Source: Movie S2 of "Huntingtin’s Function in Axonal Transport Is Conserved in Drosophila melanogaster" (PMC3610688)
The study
The authors ask whether the Drosophila version of huntingtin, the protein mutated in Huntington's disease, has a role in axonal transport like that of mammalian huntingtin. They use biochemistry in human cells, live imaging of rat neurons and fly larvae.

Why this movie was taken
It is a two-colour live recording of cultured embryonic rat cortical neurons electroporated with two constructs: Dm620HTT-GFP (the first 620 amino acids of Drosophila huntingtin; labelled DmHTT620-GFP) and BDNF-mCherry, which marks vesicles containing brain-derived neurotrophic factor. The view is the distal part of a microfluidic channel into which axons grow, away from the cell bodies. Left: GFP; middle: mCherry (both grey with inverted contrast, dark = signal); right: overlay, GFP green and mCherry red. The caption mentions arrows marking vesicle positions. The printed clock runs from 0 to 58 s over 59 frames, about 1 s per frame; the methods give 200 ms recording intervals, so frames may have been skipped. Scale bar 10 µm. Which end faces the cell body is not stated.

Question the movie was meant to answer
How do the fly huntingtin fragment and BDNF-mCherry behave over time in the same axon, and how do their positions relate?

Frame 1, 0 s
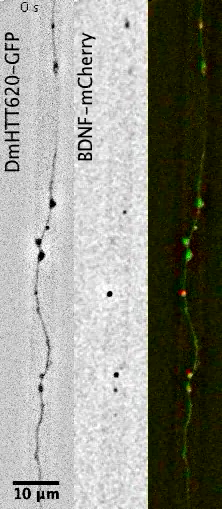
A cortical axon is a supply line: BDNF is packaged into vesicles in the cell body, and kinesin and dynein carry these along microtubules outward or back. In mammalian neurons, huntingtin sits on such vesicles and, with HAP1 and dynactin, helps couple them to both motors. The experiment asks whether the first 620 residues of fly huntingtin can join this cargo in a rat axon; if so, the GFP fragment and BDNF-mCherry should not just overlap but travel together.

At the start, DmHTT620-GFP is spread faintly along the whole thin axon, suggesting a soluble or finely dispersed pool, and is concentrated in discrete spots. BDNF-mCherry is confined to a few spots, as expected for cargo enclosed in vesicles. The brightest BDNF spot, in the middle stretch, coincides with a small GFP spot, and the two BDNF spots farther along also lie on GFP spots, as does one near the opposite end. The match is incomplete: the largest GFP accumulations carry little detectable BDNF and are probably varicosities or protein clusters, while one small BDNF spot sits between GFP spots. Overlap in one frame could be chance or shared trapping in a swelling, and it cannot yet show which vesicles are moving.

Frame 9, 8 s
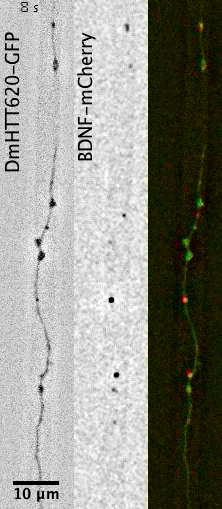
The brightest BDNF vesicle is creeping along the axon, and its small DmHTT620-GFP spot goes with it. Both stay almost still for the first second, then advance about 1.3 µm by 8 s, toward the next bright BDNF spot. Keeping together past stationary material makes chance overlap or shared trapping less likely. The average speed, near 0.2 µm/s, is well below the 0.73 µm/s mean of moving BDNF puncta in cortical axons (PMC1180452). The motors may be opposed, crowded or pausing, and the direction cannot be named.

A second pair moves at the far end, opposite the bright neighbour. The BDNF spot there proves to be two: a compact GFP spot and the fainter BDNF spot slide some 2.5 µm away from the large accumulations by 4–5 s and return by 8 s, while the other BDNF spot stays. A shared excursion and return points to one cargo changing direction. Another GFP spot, with faint BDNF just ahead, runs past the bright neighbour at about 1 µm/s and merges with the accumulation beyond by 4–5 s.

The large accumulations and the neighbour stay put, so the axon is not drifting. The small BDNF vesicle lacking a clear GFP partner holds still, then shifts about 0.7 µm in the last second.

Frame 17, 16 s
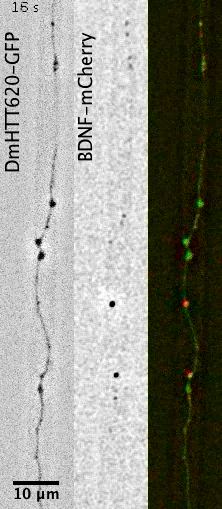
The brightest BDNF vesicle is moving in a stop-and-go way. It holds until about 9 s, steps roughly 0.5 µm by 11 s, then gains only 0.3 µm more by 16 s. DmHTT620-GFP still marks it, so their association outlasts both step and pause. Slowing like this would fit motors in opposition or a brief tether.

The far end now sends out traffic. A BDNF vesicle leaves it at about 8 s and runs some 10 µm by 14 s, near 1.7 µm/s, through the GFP accumulation there and into the bare stretch, with a faint GFP signal about 1 µm behind at 9–12 s. Another BDNF vesicle goes forward about 3 µm until 12 s, then turns back, while the GFP–BDNF pair that returned stays parked. Neighbouring cargoes are thus under different motor control.

Beyond the stationary second bright vesicle, a dim BDNF spot leaves a GFP accumulation, moving some 1.6 µm from about 9 to 15 s in the same direction, near 0.3 µm/s, while the accumulation and a fainter BDNF remnant stay. It probably paused there.

The small vesicle between GFP spots completes a real shift of about 1.4 µm by 9 s, then stops and dims. I resolve no GFP partner for it.

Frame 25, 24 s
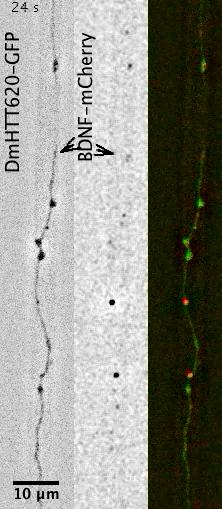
A DmHTT620-GFP–BDNF pair leaves the far end as a unit. After parking until 16 s, the compact GFP spot runs at up to about 2 µm/s away from the large accumulations and out of view by 20 s; BDNF leaves the same site and lies up to 1 µm ahead of GFP. A joint departure is strong evidence that the fly fragment rides a BDNF vesicle, and leading BDNF fits channels exposed in turn.

In the other direction, a GFP spot that emerged beyond the bright neighbour's accumulation travels almost 10 µm by 24 s, about 1.2 µm/s, with faint BDNF slightly ahead in the clearer frames. Paired cargo thus moves both ways in this axon.

A faster BDNF vesicle also becomes clear at 22 s in the bare stretch before the large accumulations and covers about 3.5 µm by 24 s. It lines up with the vesicle that entered this stretch at 14 s and is probably the same, though the signal between is near background. Its DmHTT620-GFP barely exceeds the axonal pool.

The brightest BDNF vesicle slips back about 0.3 µm by 19 s, then holds, with its GFP spot. Its neighbour does not move, so this small reversal favours opposing motors over a simple tether. The dim vesicle that left the accumulation goes on another 2 µm, mostly before 20 s.

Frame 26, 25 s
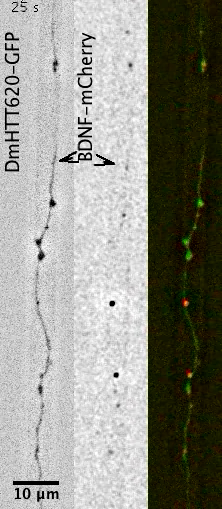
The fast BDNF vesicle continues its run, covering another 2.2 µm or more toward the first large GFP accumulation. Positions since 22 s make a smooth track near 2 µm/s, so this is real motor-driven transport, well above the 0.73 µm/s mean reported for moving BDNF in cortical axons (PMC1180452). A tiny DmHTT620-GFP thickening lies about 1 µm behind it, and a similar one trailed it at 24 s. If the two channels were exposed in turn, a vesicle this fast would be displaced between exposures, so the fly fragment may well be aboard; in any single frame the GFP signal is barely above the axonal pool.

The brightest vesicle barely shifts and its neighbour is still, so the axon is not moving. Fast and stalled cargo share this axon, which argues against a general transport block.

At the far end, two BDNF spots remain, one of them on the GFP accumulation. They are other vesicles that stayed or turned back earlier; the compact GFP spot that left has not returned.

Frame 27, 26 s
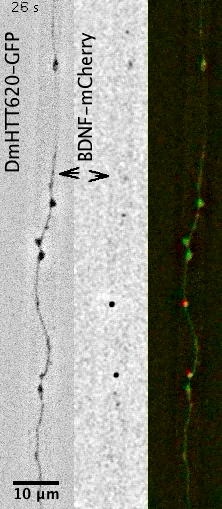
The BDNF vesicle keeps up its fast run, advancing another 2.2 µm or so and ending about 5 µm short of the first large GFP accumulation. Its positions since 22 s give a nearly constant speed of roughly 2 µm/s with no pause or reversal, as expected when one motor type dominates on a clear stretch of microtubule. Whether that is kinesin or dynein cannot be decided without knowing where the cell body lies.

DmHTT620-GFP again has a weak thickening about 1 µm behind the vesicle, and it has advanced by a similar amount. A lag that persists through the run fits one vesicle recorded in turn in the two channels, and strengthens the case that the fragment is aboard. A darker GFP patch just ahead was already there at 25 s and is not part of this cargo.

The brightest vesicle and its neighbour stay essentially in place. Well beyond the neighbour, the moving GFP spot advances again, with faint BDNF about 0.7 µm ahead, so another cargo repeats the same order of signals. At the far end, BDNF dims at sites already occupied; these spots are parked, so that fading is probably detection flicker.

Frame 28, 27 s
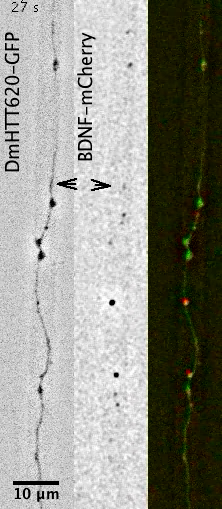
The BDNF vesicle keeps running toward the first large GFP accumulation, covering about 2 µm and ending roughly 3.5 µm short of it. Another step at close to 2 µm/s still shows no clear pause or reversal, so its motor keeps a firm hold on the microtubule. The DmHTT620-GFP thickening has advanced too, less than 1 µm behind. It now merges with the stationary GFP patch that lay ahead, so this frame supports co-transport less cleanly than the last.

The brightest BDNF vesicle shifts about 0.4 µm the opposite way, and its GFP spot by less. That would be another small reversal, as expected of opposed motors, but one step this size needs a later frame. Its neighbour is still, so the axon has not slid.

Between the large GFP accumulations, the established BDNF spot stays put, and the fainter one just under 2 µm beyond it, seen on and off since about 22 s, sharpens again: two parked vesicles at changing visibility. Another BDNF spot shows at the next accumulation, which could be resident cargo or flicker.

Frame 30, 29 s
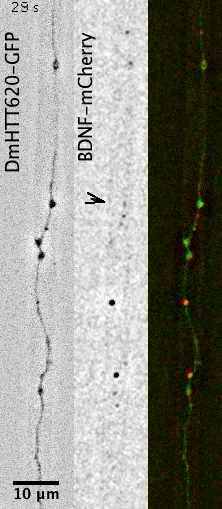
The fast BDNF vesicle completes its approach and, at 29 s, reaches the first large GFP accumulation, covering about 4 µm in two seconds. It has now run roughly 14 µm in 7 s without a pause or reversal at this sampling. It does not slow on the way in, so its motors probably remain engaged; whether it stops in the accumulation or passes through cannot be known yet.

The weak DmHTT620-GFP signal gives no clean lag here. At 28 s the nearest GFP excess coincides with BDNF and may be local material next to the accumulation; by 29 s nothing can be picked out beside the accumulation's strong signal. The loss of a visible partner therefore does not imply that the fragment has detached. The GFP patch passed earlier stays behind, confirming that it was local material.

The brightest BDNF vesicle holds where its backward step left it, making that small reversal more credible. Between the accumulations, both the established and the fainter BDNF spots persist without moving, as parked cargo would. Well beyond the neighbour, the other moving GFP spot goes on at about 0.8 µm/s with faint BDNF slightly ahead, so a slower paired cargo shares the axon.

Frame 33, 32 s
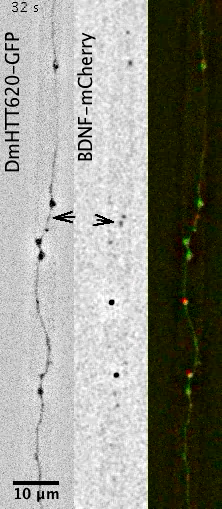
The fast BDNF vesicle is not captured by the first large GFP accumulation. It leaves the far side within a second and travels about 4.4 µm by 32 s, averaging roughly 1.5 µm/s against 2 µm/s before. A crowded swelling or brief motor-track rearrangement could slow it, but it does not visibly pause.

At 31 s it reaches the established parked BDNF spot, and the two read as one darker spot. At 32 s they are separate, with the stronger forward spot overlapping the site of the fainter parked one. The simplest reading is overtaking without capture, though an exchange, with the arrival stopping and the parked vesicle leaving, would look the same.

DmHTT620-GFP shows a slight thickening again beyond the accumulation, where the authors' arrow tracks it just under 1 µm behind BDNF. Recovery of the earlier lag supports the fragment having stayed aboard, but the signal barely exceeds the axonal pool.

The brightest vesicle and its neighbour stay parked. BDNF at the next accumulation persists, so its earlier fading was probably flicker.

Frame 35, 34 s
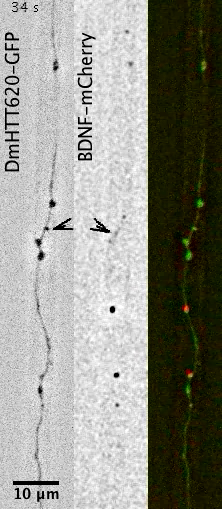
The brightest BDNF vesicle, nearly parked since its small backward step, goes forward again. It barely shifts until 33 s, then advances about 1.4 µm in one second, toward its still-stationary neighbour. This is several times its earlier creep, so the motors were probably restrained or opposed rather than lost. Its DmHTT620-GFP spot leaves the resting site too, trailing by roughly 0.7 µm. A lag appearing only when the vesicle speeds up fits sequential exposure of the two channels, and strengthens the same reading for the fast vesicle.

That fast vesicle slows to about 0.8 µm/s, then recovers to roughly 1.6 µm/s, nearing the next large GFP accumulation. Its BDNF signal becomes faint and streaked, probably from motion or defocus. The parked spot it passed remains, favouring overtaking, although exchange of similar vesicles is not excluded. Just behind it, DmHTT620-GFP now coincides with a small stationary GFP spot, so its apparent brightening there is not clean evidence of co-transport.

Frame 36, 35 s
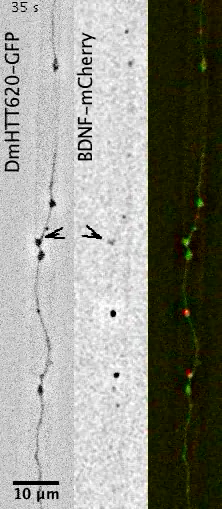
The brightest BDNF vesicle keeps going forward, adding about 0.9 µm toward its stationary neighbour after the previous second's 1.4 µm. Two successive steps make this a real resumption, so the motors on this cargo remained usable through the long pause. DmHTT620-GFP advances about 1.2 µm and is now a compact spot roughly 0.6 µm behind BDNF. Linked steps in both channels are among the clearest signs yet that the fragment and BDNF share this vesicle.

The faint BDNF streak gives way to a spot at the next large GFP accumulation. The fast vesicle has probably arrived, moving about 2 µm, but BDNF was seen here earlier, so this could be partly resident cargo. The small GFP spot behind it has not moved, confirming that it was local material. A slight GFP thickening at the arrow lies 1 µm or more behind BDNF, as expected for the partner, though the accumulation's edge makes it uncertain. The parked BDNF spot remains, again favouring overtaking.

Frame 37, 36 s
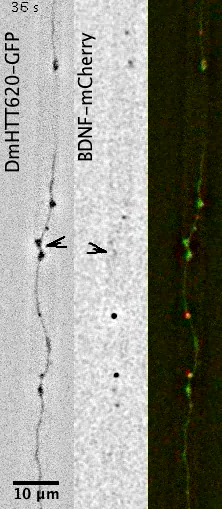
The brightest BDNF vesicle is still advancing but losing speed: its steps have gone from about 1.4 to 0.9 and now 0.6 µm per second, while its neighbour stays put. DmHTT620-GFP moves with it and nearly catches up, its lag shrinking from roughly 0.6 to 0.3 µm. A gap that scales with speed is what one vesicle imaged about half a second apart in the two channels would give, and the same delay accounts for the fast vesicle's 1 µm lag at 2 µm/s. Fragment and BDNF therefore very probably share this cargo. The slowing may reflect renewed motor opposition or crowding.

Within the paired GFP accumulations, the BDNF spot seen a second ago fades to a trace, and an even fainter one appears about 2.3 µm farther on, at the arrow. The fast vesicle is probably still travelling through, but the signal barely exceeds background, and the accumulations hide any GFP partner. The parked BDNF spot behind remains.

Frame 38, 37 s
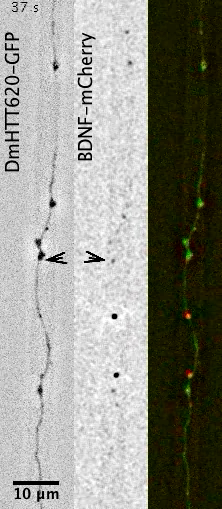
The fast BDNF vesicle has got through the paired DmHTT620-GFP accumulations at nearly full speed. Its BDNF spot sharpens and moves about 2 µm in one second, to the far edge of the second accumulation. That matches the speed of its approach run and makes the 36 s trace more believable as the same cargo. The slower stretch from 29 to 33 s, around the first accumulation, was therefore probably temporary crowding or motor-track rearrangement rather than lasting loss of motor grip. A BDNF trace also persists in the first accumulation of the pair, so the 35 s spot may have been partly resident cargo. Any GFP partner about 1 µm behind would still be hidden in the accumulation, so this step says nothing either way about co-transport.

The brightest BDNF vesicle has almost stopped, gaining only about 0.1 µm, well short of its stationary neighbour. Its DmHTT620-GFP spot, now weaker, stays within roughly 0.2 µm. The lag shrinks as motion ends, as expected if both proteins share one vesicle imaged in turn. A forward burst of a few seconds ending in a new stall again fits stop-and-go transport.

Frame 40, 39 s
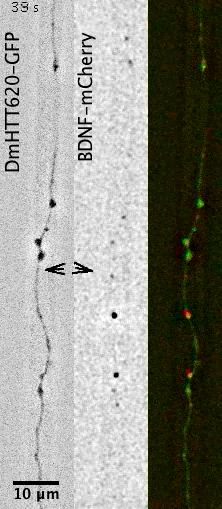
The fast BDNF vesicle has left the paired accumulations and is back in open axon, covering about 1.4 µm and then about 2 µm in successive seconds, now roughly 8 µm short of the brightest vesicle. Its motors have kept a productive grip through both obstacles. The accumulation it left briefly shows a DmHTT620-GFP tail on its exit side at 38 s; by 39 s this is gone and a weak thickening lies 1 µm or slightly more behind BDNF. That would fit the fragment leaving aboard the vesicle, though it barely exceeds the axonal pool. BDNF in the first accumulation of the pair stays, so it is probably resident cargo.

The brightest vesicle gains about 0.2 µm, then slips back nearly 0.4 µm, while its GFP spot hardly moves. BDNF now lies slightly on the backward side, as sequential exposure predicts for a reversal, but the offset is small.

At the far end, a BDNF vesicle moves about 1.5 µm over three positions, in the fast vesicle's direction, so some real traffic occurs there despite earlier flicker.

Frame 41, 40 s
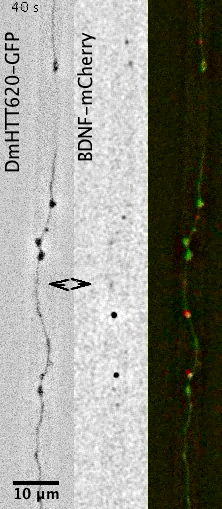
The fast BDNF vesicle keeps running through open axon, covering about 2 µm to end roughly 6.5 µm short of the brightest vesicle. Two successive steps near 2 µm/s suggest its motors are again working with little opposition after the accumulations. BDNF is now fainter and slightly stretched along the axon, which fits movement during exposure or defocus. DmHTT620-GFP has only a trace less than 1 µm behind it, no stronger than the axon's graininess, so this step adds little to the case for co-transport.

The brightest BDNF vesicle stays put, while its weakening DmHTT620-GFP spot shifts back about 0.25 µm and now coincides with it. The offset closes once the small reversal ends, as expected for one vesicle imaged in turn, though the change is near the detection limit. Its bright neighbour remains parked.

Near the end the fast vesicle came from, a BDNF spot advances another 0.7 µm or so in the same direction, supporting real traffic there.

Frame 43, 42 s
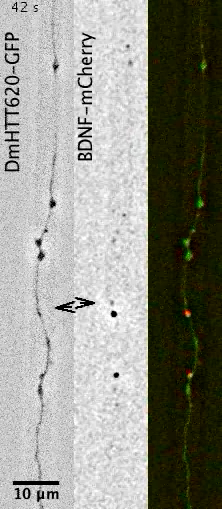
The fast BDNF vesicle keeps running at about 2 µm/s, covering roughly 4 µm in two near-equal steps and ending about 2.4 µm short of the brightest vesicle. Its motors therefore still meet little opposition, and a direct test of whether a parked organelle obstructs moving cargo comes next. BDNF is drawn out along the axon at 41 s, then compact again at 42 s, so the streak was probably motion during exposure.

DmHTT620-GFP shows a weak moving partner in only one of these frames. At 41 s a thickening lies about 1.2 µm behind BDNF, the lag expected at this speed for sequential exposure. At 42 s I see no spot clearly above the axonal pool, and the authors' GFP arrow, about 1 µm ahead of BDNF, marks none. A missing faint spot is weak evidence against co-transport.

The brightest vesicle stays essentially parked with its GFP spot, beside a still neighbour. Between the accumulations, the small parked BDNF vesicle slips back about 0.8 µm, another slow reversal. Toward the end the fast vesicle came from, another BDNF vesicle creeps forward about 0.8 µm.

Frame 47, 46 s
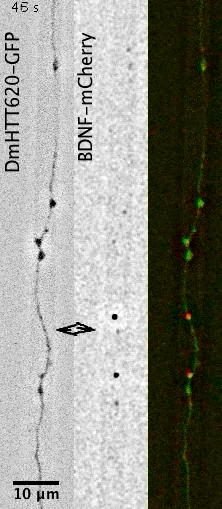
The fast BDNF vesicle passes the brightest one without being caught. It closes to about 1.4 µm at 43 s, merges with it at 44 s, shows as a faint bulge on the far side at 45 s, and lies some 3 µm beyond by 46 s, averaging about 1.6 µm/s. Here an exchange is unlikely, because the leaving vesicle is as faint as the arriving one. A nearly parked organelle therefore need not block the axon; the passing cargo may use another microtubule or have room on the same one.

The brightest vesicle itself creeps forward about 1 µm by 45 s, then slips back about 0.5 µm. The creep begins before the two merge, so it is not a push, and the reversal again suggests opposed motors. Its DmHTT620-GFP spot follows both movements, reinforcing their association.

For the fast vesicle, any GFP partner was hidden beside the brighter cargo during the pass. At 46 s a small GFP thickening shows just behind BDNF in the stretch beyond, as expected if the fragment came through too, though one frame cannot settle it. The bright neighbour stays parked. Between the accumulations, the small BDNF vesicle completes a backward shift of about 1.5 µm in all and stops.

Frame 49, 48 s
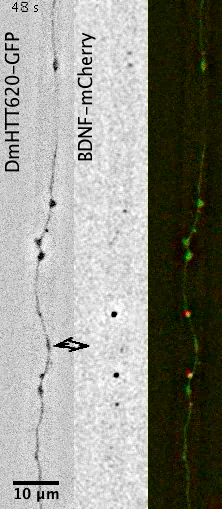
The fast BDNF vesicle holds its pace beyond the brightest one, covering about 2.1 µm and then 2 µm in successive seconds and ending some 5.5 µm short of the parked bright neighbour. The pass therefore left no lasting drag: the slower average around it, if real, was brief, and the vesicle's motors are again moving it at its usual speed of about 2 µm/s.

DmHTT620-GFP shows a thickening about 1 µm behind BDNF at 47 s, in thin axon, and again at 48 s at the authors' arrow, having advanced about as far as BDNF. That restores the lag expected for sequential exposure. The bend reached at 48 s is always dense in GFP, so part of the signal there is local, but an excess that moves in step with BDNF makes co-transport on this vesicle more likely.

The brightest vesicle holds until 47 s, then slips back another 0.5 µm or so. Its small GFP spot moves back by about the same amount, while the neighbour stays still. The fragment thus accompanies BDNF in both directions, supporting its attachment to a cargo with opposed motors.

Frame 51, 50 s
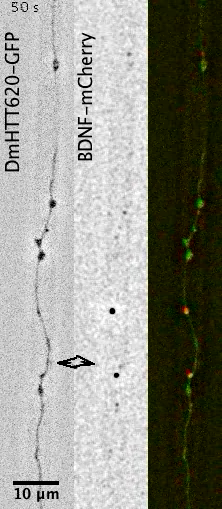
The fast BDNF vesicle is still running, covering about 2 µm and then 1.8 µm in successive seconds and ending roughly 2 µm short of the parked bright neighbour. BDNF grows fainter and slightly drawn out, so the small drop in speed is within reading error and its motors probably remain little opposed. A second pass of a stationary organelle is about to be tested.

The bend stays dense in DmHTT620-GFP after BDNF has gone, so much of the thickening there is local. Above that background, a weak excess has moved on to lie about 1.2 µm behind BDNF at 49 s, a third successive step at this lag. At 50 s it no longer stands out.

The brightest BDNF vesicle slips back another 0.7 µm in two similar steps, and its DmHTT620-GFP spot retreats about 0.5 µm while the neighbour stays fixed. GFP now lies about 0.2 µm on the forward side, lagging the reversal just as it lagged the forward burst, so the fragment is still aboard. This is sustained slow reversal rather than jitter, as expected if the opposing motor is winning.

In the paired GFP accumulations, a BDNF vesicle also moves backward, toward the small GFP spot between accumulations, so reversal is not unique to the brightest cargo.

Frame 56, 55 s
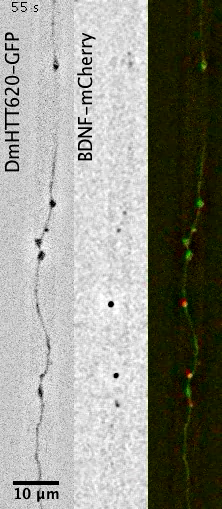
The fast BDNF vesicle passes the parked bright neighbour without being captured. It is probably hidden beside it at 51 s, emerges as an equally faint spot about 1.6 µm beyond at 52 s, then crosses the next DmHTT620-GFP accumulation at about 1.6 µm/s, a little below its usual 2, so crowding or some motor opposition is possible. By 55 s it merges with the dim parked BDNF spot beyond. A GFP thickening leaves the neighbour just behind BDNF at 52 s. From 54 s the accumulation's exit side holds more GFP, so whether the fragment continues or stays there is unclear.

The brightest BDNF vesicle continues its slow reversal, retreating another 1.5 µm at about 0.3 µm/s without a visible forward step, so a one-sided motor bias is likely. Its DmHTT620-GFP spot retreats too, about 0.1–0.5 µm behind in the direction of travel. At rest GFP lay slightly the other way, so the lag has switched sides with direction, as one vesicle imaged in turn should show.

The BDNF vesicle retreating from the paired accumulations reaches the small GFP spot and stops there. Beyond the dim parked spot, another faint BDNF vesicle advances roughly 2.5 µm by 54 s in the fast vesicle's direction, so opposite movements share the axon.

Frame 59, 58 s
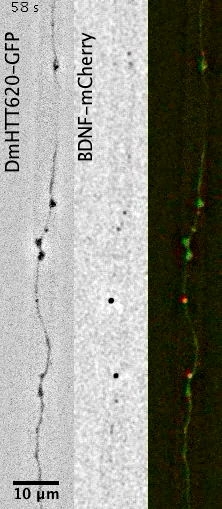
The fast BDNF vesicle probably separates from the dim parked spot. The merged signal at 55 s becomes two by 56 s, the leading one just over 1 µm ahead, followed by faint signals roughly 2 µm farther on in each of the next two seconds. That fits another pass without capture, but the other faint vesicle travels nearby, so identities are uncertain. The spot left behind ends about 0.7 µm nearer the bright neighbour, which could be a small reversal or a different vesicle.

The brightest BDNF vesicle retreats another 0.8 µm or so, almost stopping in the last second. Its DmHTT620-GFP spot, distinct again, is slightly behind at first and coincides with BDNF at the end, as expected for one cargo imaged in turn. The neighbour stays parked.

Overall, the fly fragment very probably travels on several BDNF vesicles and in both directions: the brightest one, the pair that left the far end, and probably the fast one, where GFP averaged over its run rises about 1.2 µm behind BDNF, the lag its speed predicts. That supports a conserved link to vesicles, but co-movement alone does not show that the fragment drives transport.

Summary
BDNF vesicles travel along axonal microtubules under kinesin and dynein. In mammalian neurons, huntingtin helps couple these motors to the cargo. Here DmHTT620-GFP filled the axon faintly and also formed spots and stationary accumulations, while BDNF-mCherry marked discrete vesicles.

The brightest BDNF vesicle moved in a stop-and-go way. It crept forward until 16 s, stayed nearly parked with small reversals, burst ahead at 34–36 s, stalled, then retreated from about 46 to 58 s at up to 0.3 µm/s. Opposed motors would explain this. A small DmHTT620-GFP spot accompanied it throughout.

At the far end, a compact GFP spot and a BDNF spot made a shared excursion and return (0–8 s), parked, then left together at up to 2 µm/s (16–20 s). In the other direction, a GFP spot with faint BDNF just ahead moved some 16 µm at about 1 µm/s (15–31 s).

A fast, faint BDNF vesicle, clear from 22 s and probably the one that left the far end at 8 s, ran one way at about 2 µm/s, slower in places. It passed GFP accumulations (29–38 s), the brightest vesicle (44 s) and its parked neighbour (51 s); its identity is less certain after 55 s. The neighbour hardly moved, so the axon did not slide. Without knowing where the cell body lies, neither direction can be named.

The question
The movie answers largely yes. DmHTT620-GFP and BDNF-mCherry very probably share cargo: the brightest pair moves out and back together, and the far-end pair leaves as a unit. GFP lags BDNF in proportion to speed, on whichever side is behind, as a delay of about 0.6 s between the two exposures would produce; at rest they nearly coincide.

For the fast vesicle, GFP in single frames barely exceeds the axonal pool. Averaged over its run in clear axon, however, GFP rises about 1.2 µm behind BDNF, the lag expected at its speed, and does not do so at the same places at other times. Co-transport there is probable. Overlap is still incomplete: the large GFP accumulations carry little BDNF, and some BDNF spots have no resolvable GFP. The movie cannot show that the fragment drives transport.

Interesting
1. A fast BDNF vesicle passes nearly parked ones without capture (44 s, 51 s). Separate microtubules, or room on one, could allow this. I am fairly sure of the passes, not of the mechanism. Faster imaging with super-resolved or electron-microscopic mapping of microtubules could test it.

2. The brightest vesicle reverses while keeping its GFP spot, and paired cargo runs fast in both directions. The fragment may stay bound whichever motor dominates. In mouse cortical axons, huntingtin's phosphorylation state changes BDNF speed in each direction (PMC7005633), and in fly axons huntingtin moves both ways with Rab4 vesicles (PMC7331280). The reversal is clear; the motor explanation is a guess. Partial inhibition of kinesin or dynein, in axons of known orientation and with simultaneous two-colour imaging, could test it.

3. The large GFP accumulations stay put and hold little BDNF, and the fast vesicle slows near some of them but crosses. One of them takes in a moving GFP spot (4–5 s) and another emerges from it about 10 s later, so they may be stopping places. They could also be varicosities with more cytoplasm or clusters of overexpressed fragment. Their persistence is certain; the slowing is less so. A soluble volume marker, organelle markers, photobleaching recovery and lower expression would separate these options.

